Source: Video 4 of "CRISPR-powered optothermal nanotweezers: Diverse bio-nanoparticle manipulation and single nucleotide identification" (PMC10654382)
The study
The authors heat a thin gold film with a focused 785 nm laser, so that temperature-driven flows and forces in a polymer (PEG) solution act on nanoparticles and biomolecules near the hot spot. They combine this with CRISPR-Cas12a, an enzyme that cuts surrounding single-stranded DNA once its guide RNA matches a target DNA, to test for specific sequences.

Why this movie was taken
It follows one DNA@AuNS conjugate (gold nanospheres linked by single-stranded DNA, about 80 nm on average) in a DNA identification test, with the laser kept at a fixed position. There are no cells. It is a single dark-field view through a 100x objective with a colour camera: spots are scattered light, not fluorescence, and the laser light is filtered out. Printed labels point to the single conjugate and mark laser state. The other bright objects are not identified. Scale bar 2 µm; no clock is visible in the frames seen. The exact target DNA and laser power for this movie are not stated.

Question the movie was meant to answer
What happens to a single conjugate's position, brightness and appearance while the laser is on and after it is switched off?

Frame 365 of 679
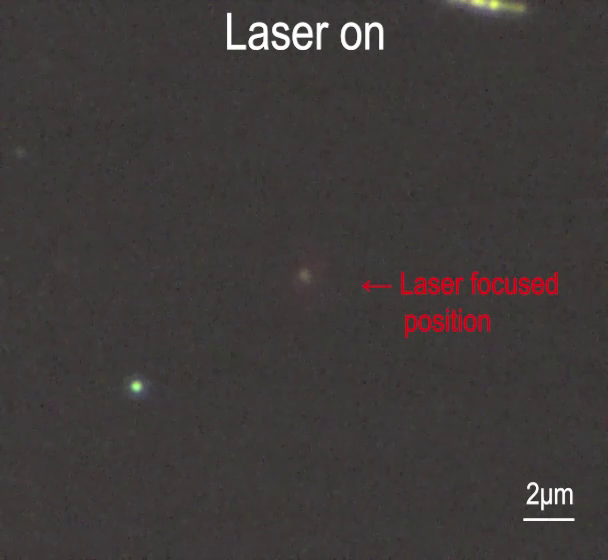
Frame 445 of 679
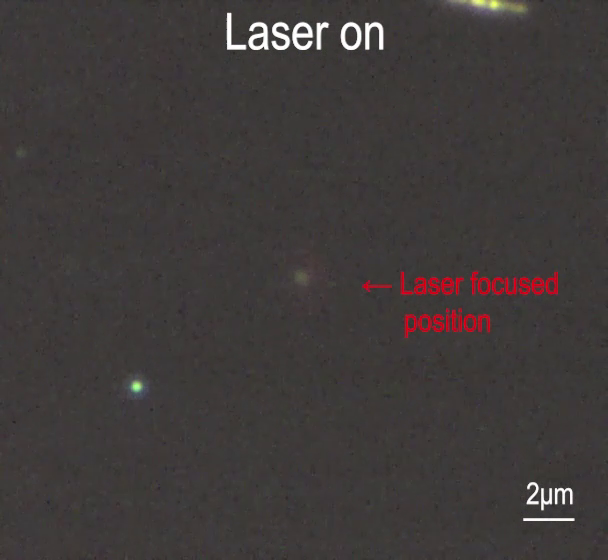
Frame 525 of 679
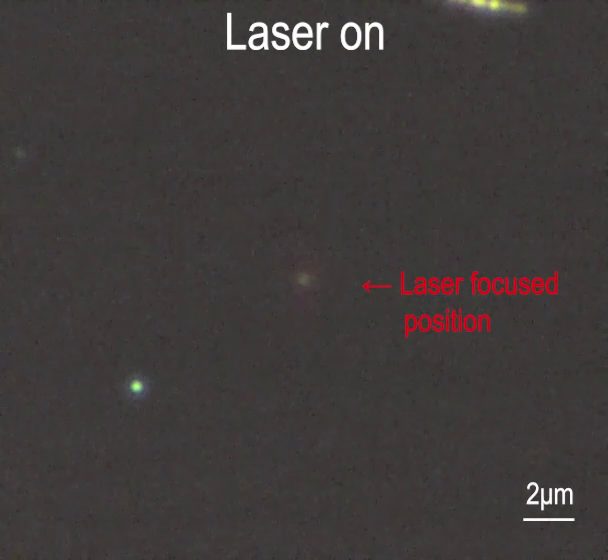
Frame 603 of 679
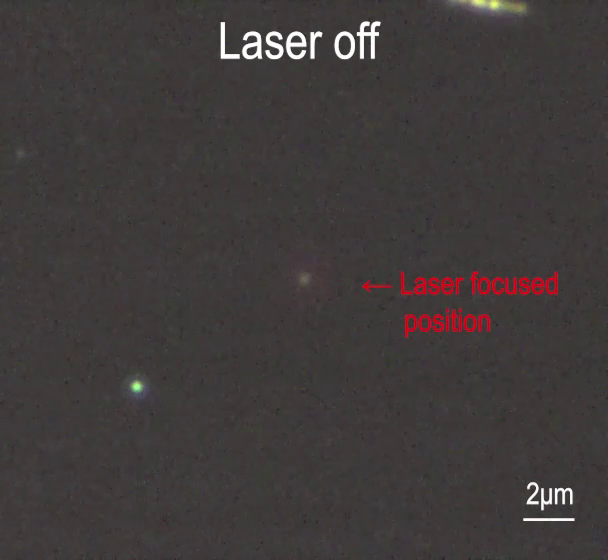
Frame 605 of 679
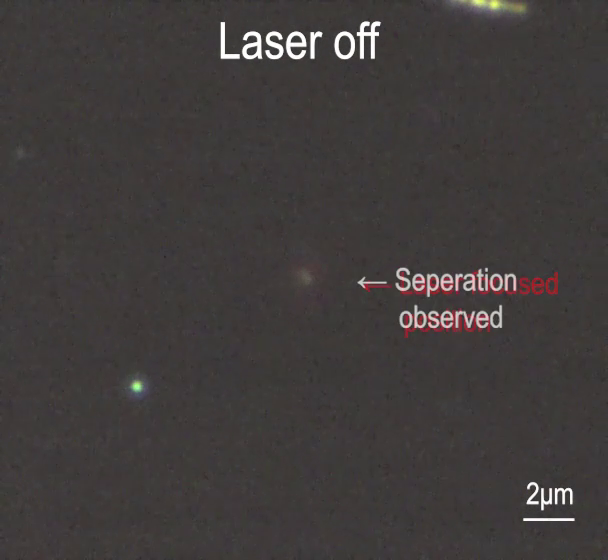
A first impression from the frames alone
One lasting, short-wavelength-weighted brightening of the trapped spot, with no visible arrival. Seen: after about 150 frames of steady confinement the trapped spot gains roughly 15 to 35 percent light within a few frames near 353, most at short wavelengths. It stays brighter until release, while the anchored haloed spot does not change. Known: close gold spheres couple optically, and coupling generally shifts scattering to longer wavelengths, so a change in spacing can alter hue. Inference: a single abrupt step fits either a discrete loosening of the cluster after Cas12a cuts linkers, or the arrival of a second small particle from above the focal plane. Simple loss of gold would predict dimming, which is not seen. If loosening is the cause, the step would report cleavage while the beam is still on, earlier than the separation the authors label.

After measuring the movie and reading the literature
Trapped gold cluster brightens before it "splits"
In one movie, a gold-DNA cluster held in a laser hot spot suddenly and lastingly brightened; after release one of two spots had all the cluster's original light, which fits a second particle joining the trap better than the cluster being cut, although no arrival was clearly seen.

What could not be tested comes first. No control movie without Cas12a or target exists, half the frames are undecoded, and the search for a visible arriving particle found nothing of full brightness. The cause is therefore inferred from one event.

The movie follows one cluster of small gold spheres tied by single-stranded DNA and held in a laser hot spot. Target-activated Cas12a should cut the ties. The first reader saw the trapped spot brighten once near frame 353 and asked whether the cluster had loosened or another particle had arrived.

The brightening is real. All channels step up at 351-353, by 14% in red, 29% in green and 35% in blue, and stay up with a sag until release. Two stationary spots and empty background do not step, and the spot does not move.

The light budget speaks against loss of gold. The brighter released spot has 1.04, 1.07 and 0.92 times the free conjugate's red, green and blue light before trapping, and 1.09, 1.05 and 0.98 times that of the first laser-off check. It is not bluer. The added light has the faint spot's blue-to-green ratio, not the bright one's. A second object is seen in 1 of 14 frames in the first laser-off check and in 30 of 33 after release. Because small-particle scattering rises steeply with gold content, a cluster that shed a sizeable piece should have dimmed; that is inference. Co-trapping of a second particle fits best, at about 60%.

Several measurements disagree. The step is only 51-77% of the faint spot's light, and its red-to-green ratio is nearer the bright spot's. Injected in-focus particles were found 71 of 71 times, yet the only candidate arrival is a weak blob 1.2 um away at 345-349, noticed after the fact. The supplement says newcomers arrive within focus. Video 3 shows a similar, slower rise, but its released spots overshoot in blue by 26% and the bright one is brighter than the trapped conjugate was, so it does not decide. Cutting remains at about 30%.

The paper already reports and plots the rise for Video 3 and attributes it to cleavage, while its supplement says it is not direct evidence and names entry of other particles as a risk. The nearest independent paper opened follows cutting on fixed gold rods by spectral shift. What is left is the colour-resolved budget in Video 4. It does not undo the assay, which counts many events against a no-target threshold; it shows why two spots after release need not mean a cut in a given event.

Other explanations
1. Cas12a cuts linkers and the split raises scattering (the authors' reading for Video 3). About 30%. For: no arrival seen; one event then two spots, in an assay built for cutting; lossy clusters of about 45 15-nm spheres need not scale as Rayleigh. Against: the bright product keeps the full original light and does not turn bluer, so gold loss and uncoupling would have to cancel in three channels.

2. Loosening at 353 with fragmentation only later. About 4%. Against: the bright spot is back at its original light and colour on release.

3. One object changing height, focus or illumination. About 4%. Against: sharp step, unchanged lateral spread, flat references. Height does change brightness strongly in Video 3, so it may explain why step and faint spot differ.

4. Laser leakage rise. About 1%. Leakage is red and broad; the added light is neutral and compact, and red rises least in proportion.

5. Codec or display artefact. About 1%. The anchored spot shows an early sharpening or encoder change before about frame 135, nothing at 353.

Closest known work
PMC10654382 (source, opened): same phenomenon in Video 3, read as cleavage. Left as new: the Video 4 step and the colour-resolved light budget.
PMC11502048 (opened, passages; nearest independent paper): single gold-nanorod dark-field spectra during CRISPR-Cas action, 8 nm redshift on binding then a slow 4 nm blueshift on cutting. Same: optical report of cutting on one gold particle. Differs: fixed rod, no cluster splitting, no trap, no second particle.
PMC13426280 (opened, passages): single-cluster dark-field colour separates target-made dimers from other spots. Differs: no trap, no cutting.
PMC4650782 and PMC10725443 (search abstracts only): brightening of gold after bond cleavage by loss of energy transfer; signal of single and multiple gold particles.

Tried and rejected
Focus drift, encoder change, laser power and blank-field fluctuation, by reference traces. Peak-picking bias: an injected 776/1066/998 spot came back as 785/1105/995; pure blank peaks give about 300. In-plane arrival: searched, only the weak 345-349 blob. Two early 'free particle' tracks had no light above background and a third (599-611, 404/660/527) was much weaker than the faint spot. Exact equality of step and faint spot: tested and rejected. Video 3 as a clean second case: tested, does not close in blue.

